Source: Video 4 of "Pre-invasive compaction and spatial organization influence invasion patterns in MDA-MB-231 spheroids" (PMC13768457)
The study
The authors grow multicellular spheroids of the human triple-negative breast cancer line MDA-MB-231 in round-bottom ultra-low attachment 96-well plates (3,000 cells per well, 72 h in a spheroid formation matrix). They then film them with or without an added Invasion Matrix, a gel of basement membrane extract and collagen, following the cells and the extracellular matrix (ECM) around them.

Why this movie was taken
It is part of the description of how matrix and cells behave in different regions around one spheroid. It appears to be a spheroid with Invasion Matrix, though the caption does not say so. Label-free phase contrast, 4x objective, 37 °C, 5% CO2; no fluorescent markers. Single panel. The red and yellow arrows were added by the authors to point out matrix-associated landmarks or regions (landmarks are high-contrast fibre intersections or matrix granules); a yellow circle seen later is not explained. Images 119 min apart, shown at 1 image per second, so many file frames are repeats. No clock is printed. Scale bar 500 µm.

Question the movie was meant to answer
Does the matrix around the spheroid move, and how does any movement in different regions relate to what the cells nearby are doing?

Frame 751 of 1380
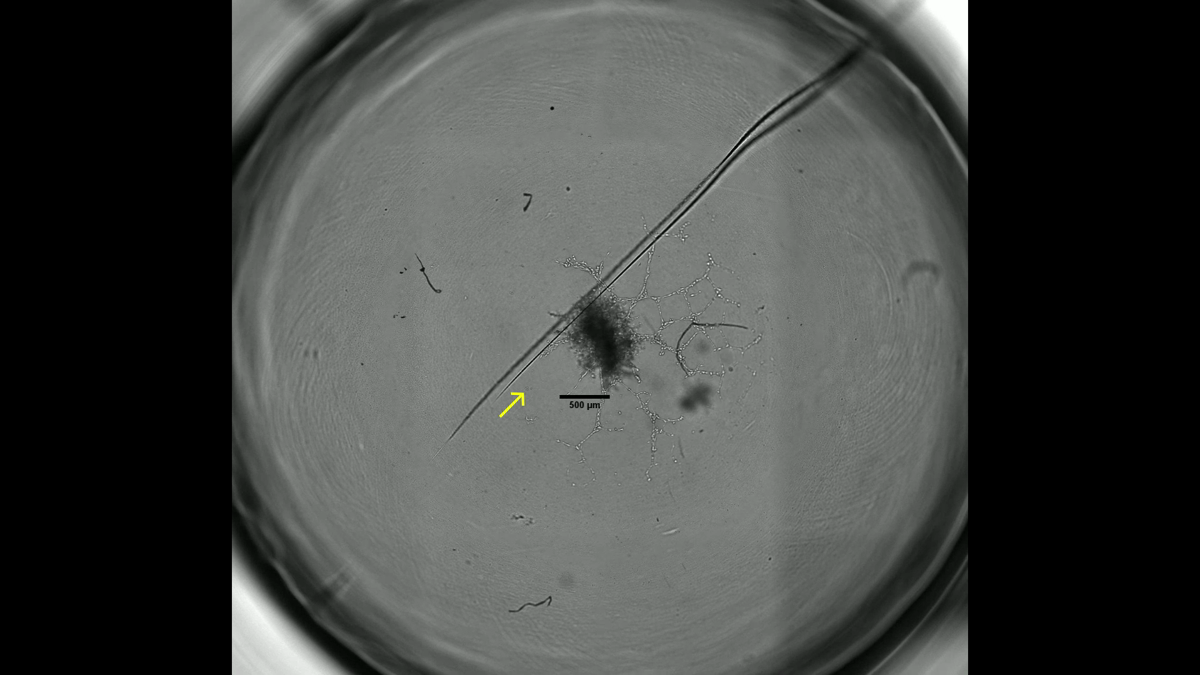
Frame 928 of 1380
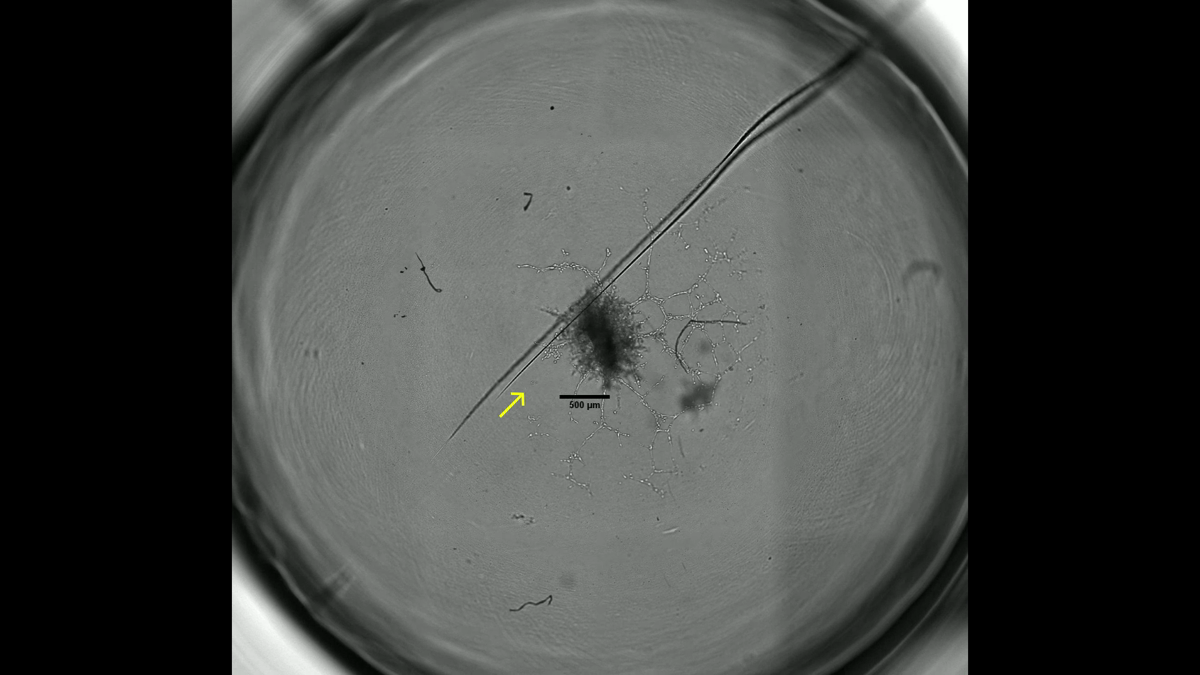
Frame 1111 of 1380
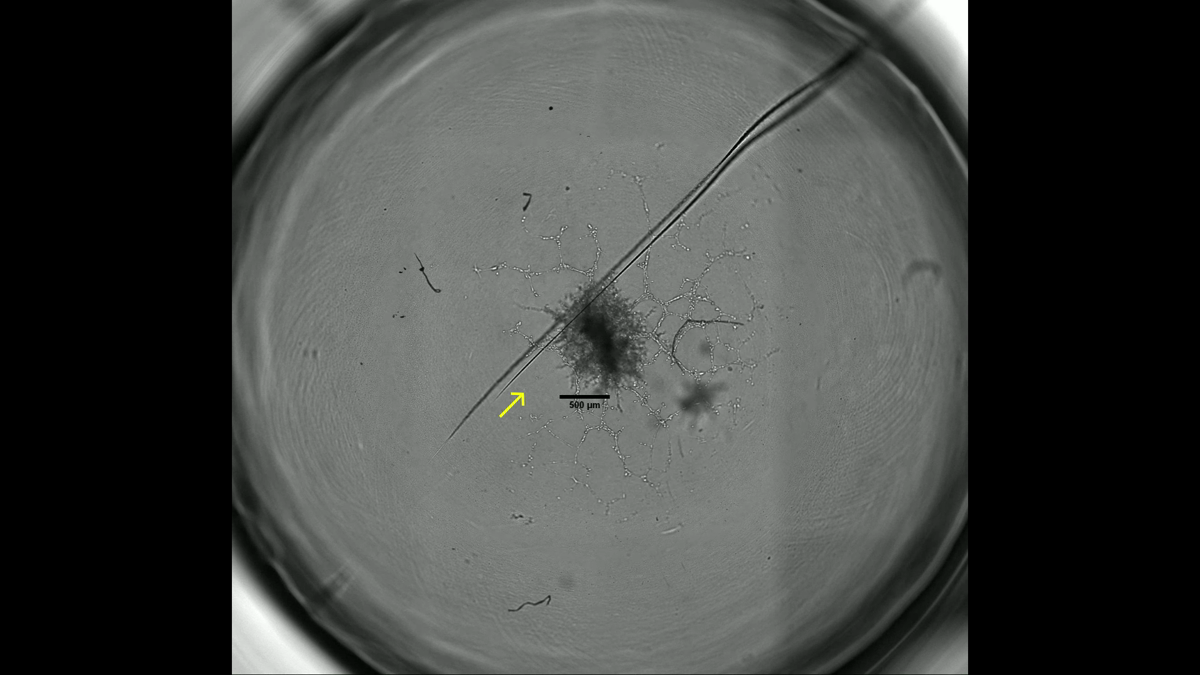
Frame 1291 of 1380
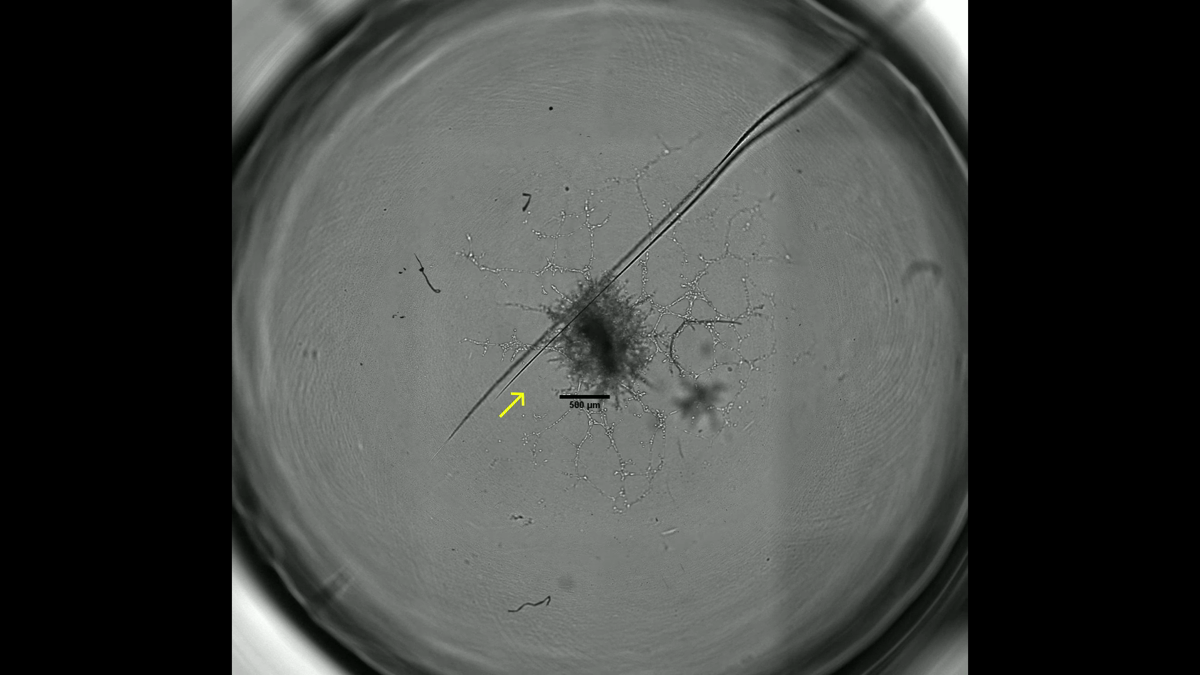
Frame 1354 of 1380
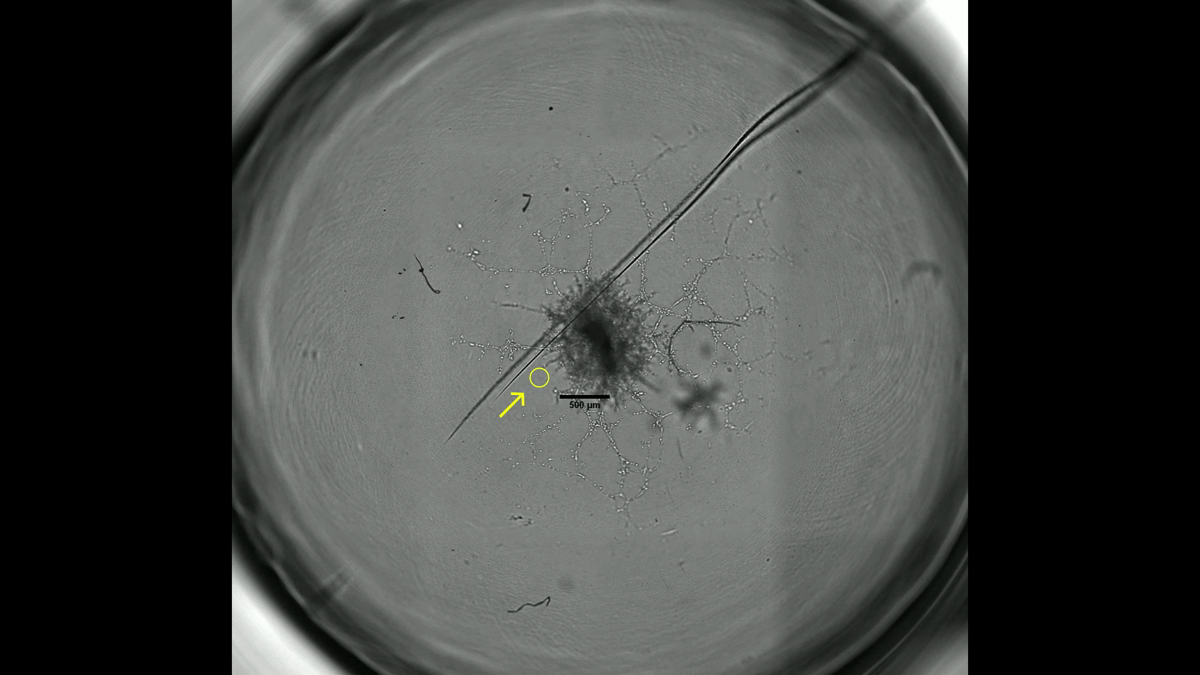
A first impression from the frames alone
The sector with the largest tracked matrix displacement is one that cells barely enter. Seen: the granule first marked by the yellow arrow ends about 180 µm nearer the body. No strand is resolved at its final position, and long files leave mainly in other directions. The curved fibre is densely occupied by cells yet moves a little less (about 160 µm). Inference: inward matrix transport and outward invasion may be partly separable. Cells that keep pulling without detaching could compact the gel and hinder exit, or the crease could isolate this wedge of gel. This differs from the usual picture in which collagen gels pulled and aligned by a spheroid become invasion tracks.

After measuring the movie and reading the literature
Gel pulled inward where few cells go
In one breast-cancer cell cluster, one speck in the gel slid about 185 micrometres inward through a sector that ended with almost no cells, but gel full of cells moved about as far and a group of cells had been at the sector's inner edge, so what moved it is untested.

The first reader noticed a granule in the gel that travelled far towards the spheroid through a sector cells seemed to avoid, and suggested that pulling on matrix and invading it may be partly separable. This is one granule in one spheroid. The tests that would decide the cause (depth of cells and granule, gel density, blocked contractility, wells without a crease) cannot be run on these files.

The movement is real. In an unannotated copy of the same spheroid the granule moved 185 µm inward, while static debris stayed within a pixel. Its sector ended as the emptiest of 18, with 0.5% cell cover against about 13-24% beside it.

The word 'largest' cannot be kept. A curved fibre among cells moved about 165-183 µm at its kink and inner arc, and automated marks differed from hand-placed ones by up to 30 µm. The wedge was also not untouched: cells followed the crease into its inner margin and came within about 250-276 µm of the granule.

Timing favours local pulling. The granule was nearly still until image 25, moved at 5-8 µm/h in images 27-33 with the cluster present, then slowed. Its heading in that phase (46°) lay between the body's centre (34°) and the cluster (55°). The paper likewise says that this landmark moved only after protrusions emerged in its region.

Several measurements go against this. Cells were nearer the granule after image 35, when it was slow, than when it was fast. A neighbouring clump with cells only about 110-135 µm away moved more slowly. The overall heading equals the direction to the centre, as pull by the whole body would give. In Video 3 displacement does not rise with cell cover. I therefore rate local traction at about 60% and whole-body pull at about 25%. Compaction blocking exit is possible but untested; fronts were still advancing at the end. The crease may have steered cells.

Neither of two other spheroids gave a clear repeat, and both had few usable marks.

The idea is in print. PMC11078555 reports the strongest matrix displacement around tumour explants where no cells escape, and PMC4896628 shows collagen contracting while invasion is inhibited beside a cut. Only a single example inside an MDA-MB-231 spheroid is left. Figure images were unavailable; both supplementary texts were read and do not address this. Interest is low.

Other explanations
1. Pull by the whole body and its spreading front, not by a local cluster: about 25%. For: overall heading matches the centre; poor link between nearest-cell distance and speed. Against: abrupt onset and slowing, later than on the fibre side; heading change.

2. Matrix transport and invasion separable because compacted gel blocks exit (first reader): about 10%. For: similar final displacement with 0.5% and 40-44% cell cover; no positive relation in Video 3. Against: movement came while cells were at the wedge's edge; cell fronts were still advancing at the last image. Gel density untested.

3. Crease steers cells or isolates the wedge: about 25% as a contributor to the low cell cover, compatible with any of the above. For: the cluster runs along and across the crease. Against: cells cross the crease. Untestable without crease-free wells; its height is unknown.

4. Drift, annotation or tracking artefact for the movement itself: under 3%.

5. Landmark selection for the word 'largest': very likely. Trackable marks are few, cell-filled gel hides them, and tracker disagreement (about 30 µm) exceeds the differences.

6. Cells present at the granule's depth but out of focus: cannot be excluded with one plane.

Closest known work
Nearest: PMC11078555 (opened). In tumour explants in collagen, strong matrix displacement anticorrelates with cell escape along the boundary (correlation -0.598): 'The strongest displacements of the ECM are generated in regions of the explant boundary where no cells escape'. Same: the spatial claim, quantified. Differs: patient explants, attributed to tissue surface tension; its MDA-MB-231 spheroids pull hard and escape extensively.

PMC4896628 (opened): CT26 spheroids in collagen cut on one side; there 'the collagen still contracts' but invasion is inhibited. Same: contraction with little invasion beside a boundary. Differs: deliberate cut, other cells.

PMC4791242 (opened): HT1080 spheroids pull beads inward about 68 µm in 7 h. No angular map in passages read.

PMC7192581 (opened): matrix deformation in 5° segments around spheroids and tumoroids; not compared with invasion in passages read.

PMC7854660 (opened): label-free, spatially uneven collagen displacement during invasion.

PMC11069407 (search result only): gel contracts towards glioblastoma spheroids.

Left as new: only a single example of the dissociation inside one MDA-MB-231 spheroid beside a crease.

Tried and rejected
Tracker locked onto the yellow arrow; with annotations masked it slipped off the granule late; both replaced by MOESM9. Automated landmarks: too few moving marks for a displacement-versus-angle correlation, and the granule was not among those listed. Red ring went out 37 µm and partly back, and the faint fibre appeared still (2 µm at the end); both were covered by cells, with minimum NCC 0.70 and 0.31, so neither was used. First Video 3 run misplaced the centre in the dark border, redone in a check. MOESM10 marks lie mostly along an out-of-focus fibre, so sliding along it cannot be excluded.

